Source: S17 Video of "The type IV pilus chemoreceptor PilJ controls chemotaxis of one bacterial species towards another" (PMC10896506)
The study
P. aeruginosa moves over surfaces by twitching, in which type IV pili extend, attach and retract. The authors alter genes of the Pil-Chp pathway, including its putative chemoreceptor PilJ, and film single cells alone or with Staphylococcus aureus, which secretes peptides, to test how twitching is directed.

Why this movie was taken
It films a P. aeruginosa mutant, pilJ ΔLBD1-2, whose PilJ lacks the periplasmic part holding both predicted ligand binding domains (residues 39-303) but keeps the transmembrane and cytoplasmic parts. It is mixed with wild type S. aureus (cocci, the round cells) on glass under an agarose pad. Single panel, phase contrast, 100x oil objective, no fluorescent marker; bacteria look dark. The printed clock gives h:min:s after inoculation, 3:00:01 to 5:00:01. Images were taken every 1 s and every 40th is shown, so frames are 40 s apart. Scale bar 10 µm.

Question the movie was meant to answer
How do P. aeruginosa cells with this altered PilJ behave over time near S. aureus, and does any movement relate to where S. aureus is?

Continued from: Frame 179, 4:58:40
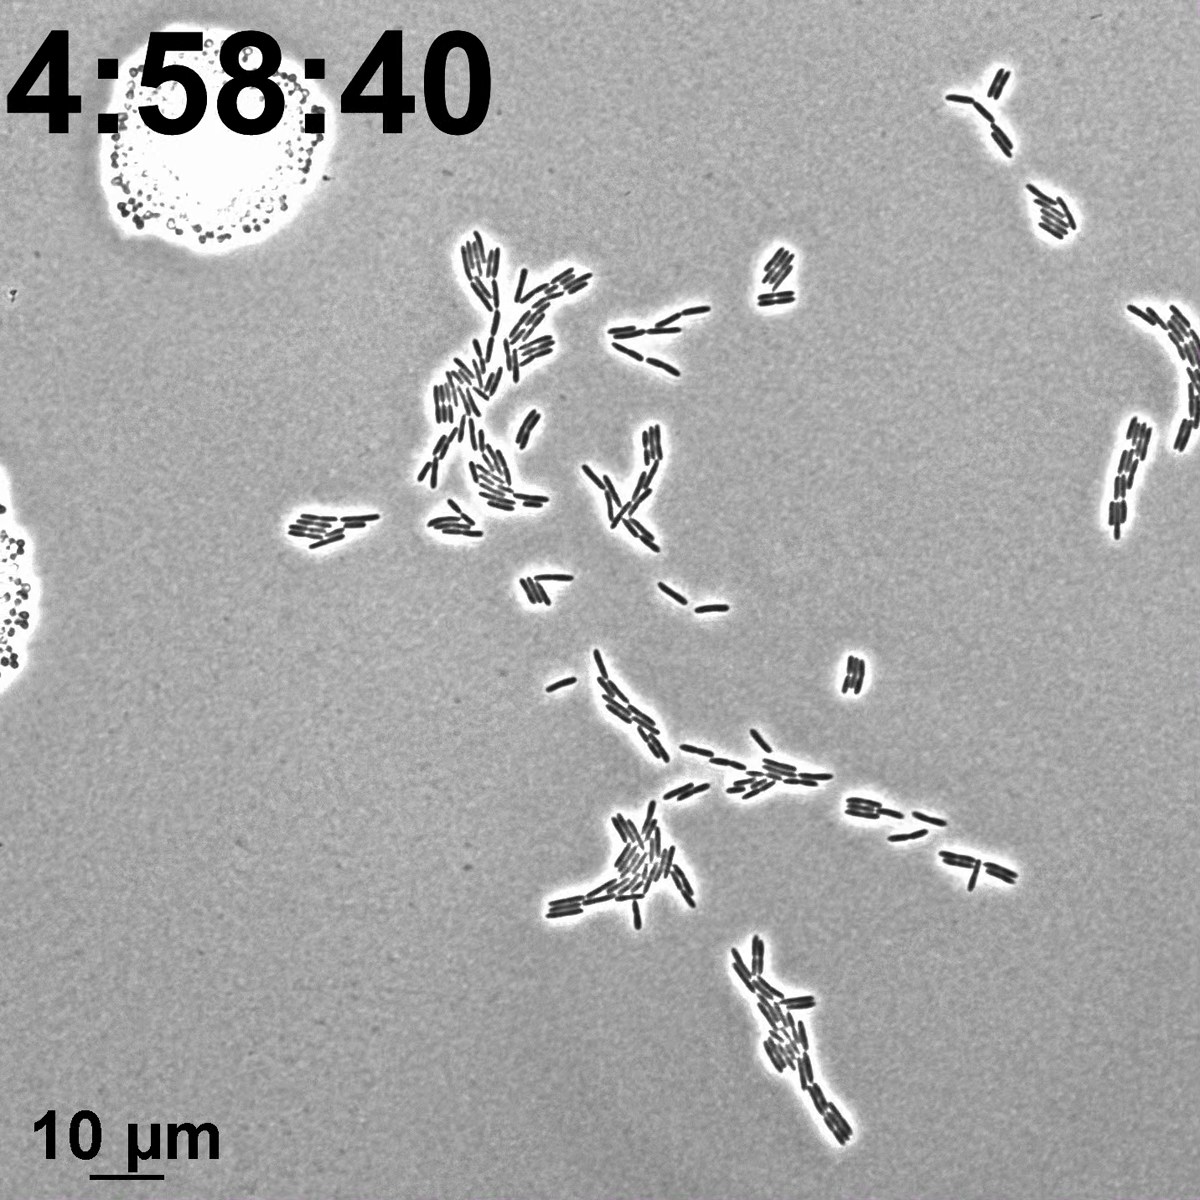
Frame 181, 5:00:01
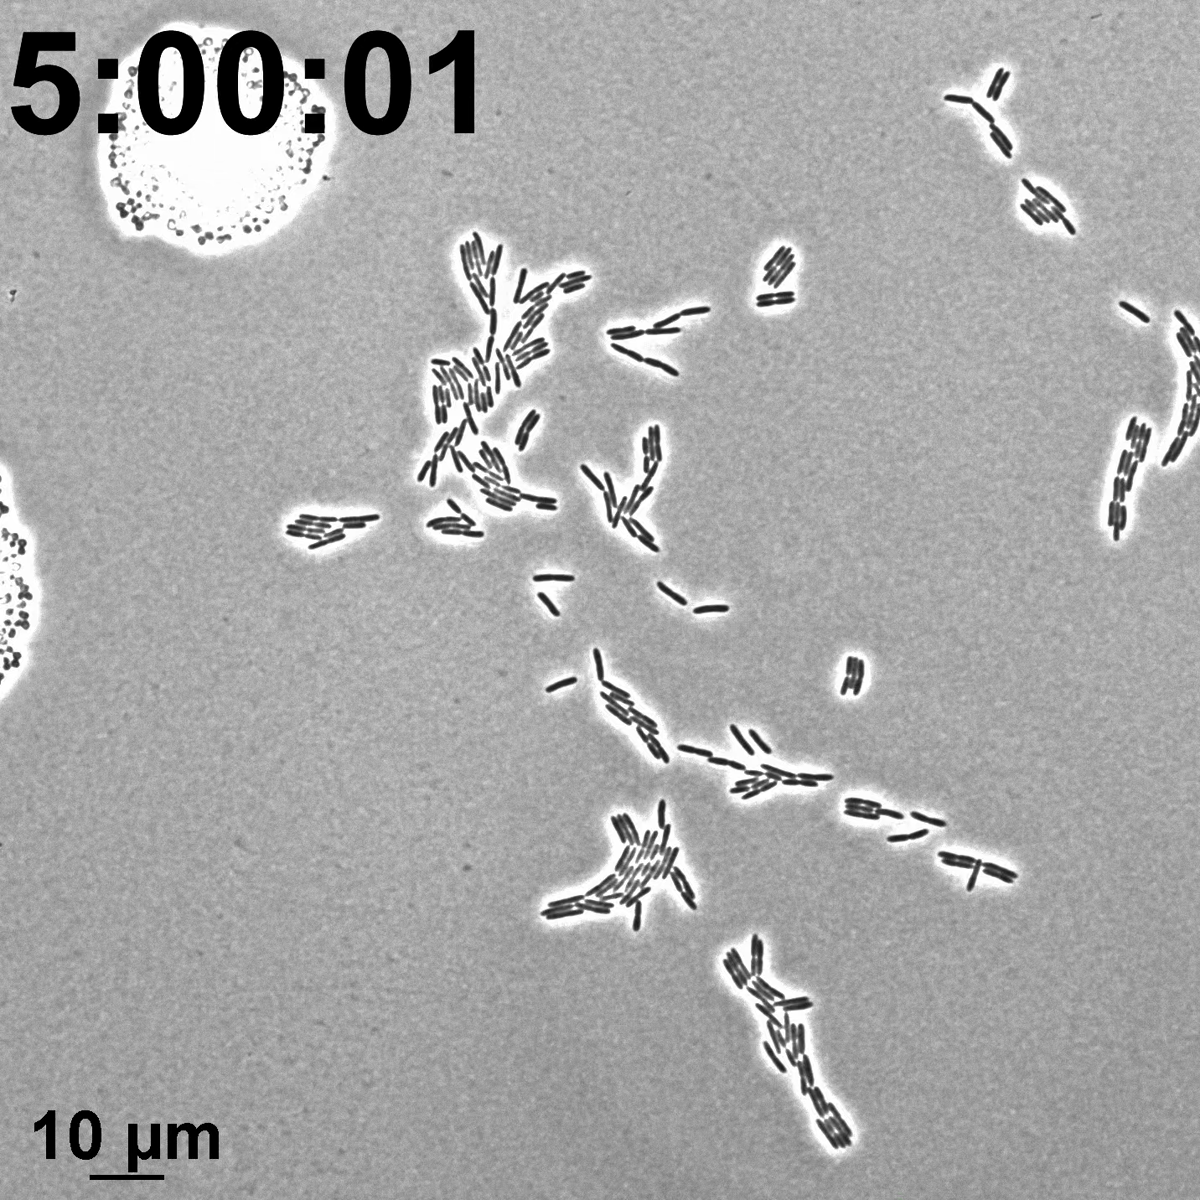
The mutant ends the two hours still twitching vigorously but with no consistent bias toward *S. aureus*. Of the three rods stopped beside the lone rod, two restart and cover roughly 9 µm toward the chain by 4:59:20, at about 0.2 µm/s. By 5:00:01 they have probably merged with its rear raft, while the third rod stays put. Their heading would also suit attraction, but the run ends at neighbours. Meanwhile, the rods nearly bridging to the rear cluster are gone by 4:59:20, probably drawn into it. The most distant raft sheds a rod and creeps a few micrometres along the field edge, and the tip packet's front does not advance.

Over the film, truncated PilJ leaves pilus-driven movement intact, and no *P. aeruginosa* rod is seen to reach the main colony. That fits a lost ability to sense its peptides through PilJ's periplasmic part. A later review reports that cells with PilJ lacking residues 39–303 stay motile but cannot chemotax [PMC12632253]. This one film, with no wild-type cells and few independent tracks, could not show that loss alone.

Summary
*P. aeruginosa* twitches by extending, attaching and retracting type IV pili, and PilJ is thought to feed signals through ChpA to control this machinery. Here PilJ lacks its periplasmic ligand-binding part, yet pilus-driven movement persists. At 3:00:01 about 30 rods form one raft roughly 60 µm from *S. aureus*. The raft breaks, briefly rejoins, and parts for good by 3:04:00. A vanguard approaches the cocci, passes alongside and travels away until 3:30:40, mostly at 0.1–0.2 µm/s. From about 3:40, groups repeatedly stall, split, restart and merge, often heading opposite ways. Rods grow and divide throughout, and exchange between neighbours spreads them into a broken network by 4:48:40. A pair passes about 7 µm from the main colony near 4:51, at up to 0.25 µm/s, without turning in. At 5:00:01 the nearest large chain still lies about 20 µm from the cocci, and no rod has been seen to reach them. Local pilus pulling, adhesion and neighbour contact probably shape most paths.

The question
The movie answers partly. It shows clearly that the mutant twitches over the two hours, in bouts and mostly in groups. Its movement shows no consistent relation to *S. aureus*: the vanguard passes and recedes (3:15:20 to 3:30:40), groups split in opposite directions (4:01:20 to 4:22:40), and the closest pair skirts the colony (4:48:40 to 4:52:40). Some runs do head toward the cocci, but most end at neighbours, so a weak bias remains possible. The second colony at the field edge, visible by 4:30:40, complicates any gradient.

The same study's other films help. The mutant filmed without *S. aureus* (S16 Video) also splits, stalls and merges in packets, so none of this behaviour needs the cocci. Wild-type rods (S2 Video) instead leave their raft singly and settle around the colony by 5:15, though they start closer. The mutant without a flagellum (S18 Video) still moves in packets, which supports pili as the motor; a few of its rods do contact *S. aureus*, so reaching it is not impossible. A review reports this deletion leaves cells motile but unable to chemotax [PMC12632253]. This movie fits that, but one field with few independent tracks could not prove it.

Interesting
1. Rods mostly travel as aligned packets and change heading on contact. Cohesion may override individual steering, or neighbours may trigger pole switching. I am confident of the pattern, less of the cause. Labelling pili and tracking individual rods before and after contact, at low and high density, would test this.

2. Rods repeatedly move along routes already occupied by others, such as the column reaching back to the rear cluster (4:01:20 to 5:00:01). Deposited polysaccharide or furrows in the agarose could guide them. Confidence is low, since neighbours lie on the same routes. Psl-deficient mutants and stiffer pads could separate these explanations.

3. The main *S. aureus* colony roughly doubles in diameter, from about 13 to 30 µm, as *P. aeruginosa* multiplies nearby. Secreted antistaphylococcal factors may not yet be effective at this distance. The growth is clear, but partial inhibition is not excluded. Comparing growth alone, with this mutant and with contacting wild type would test it.

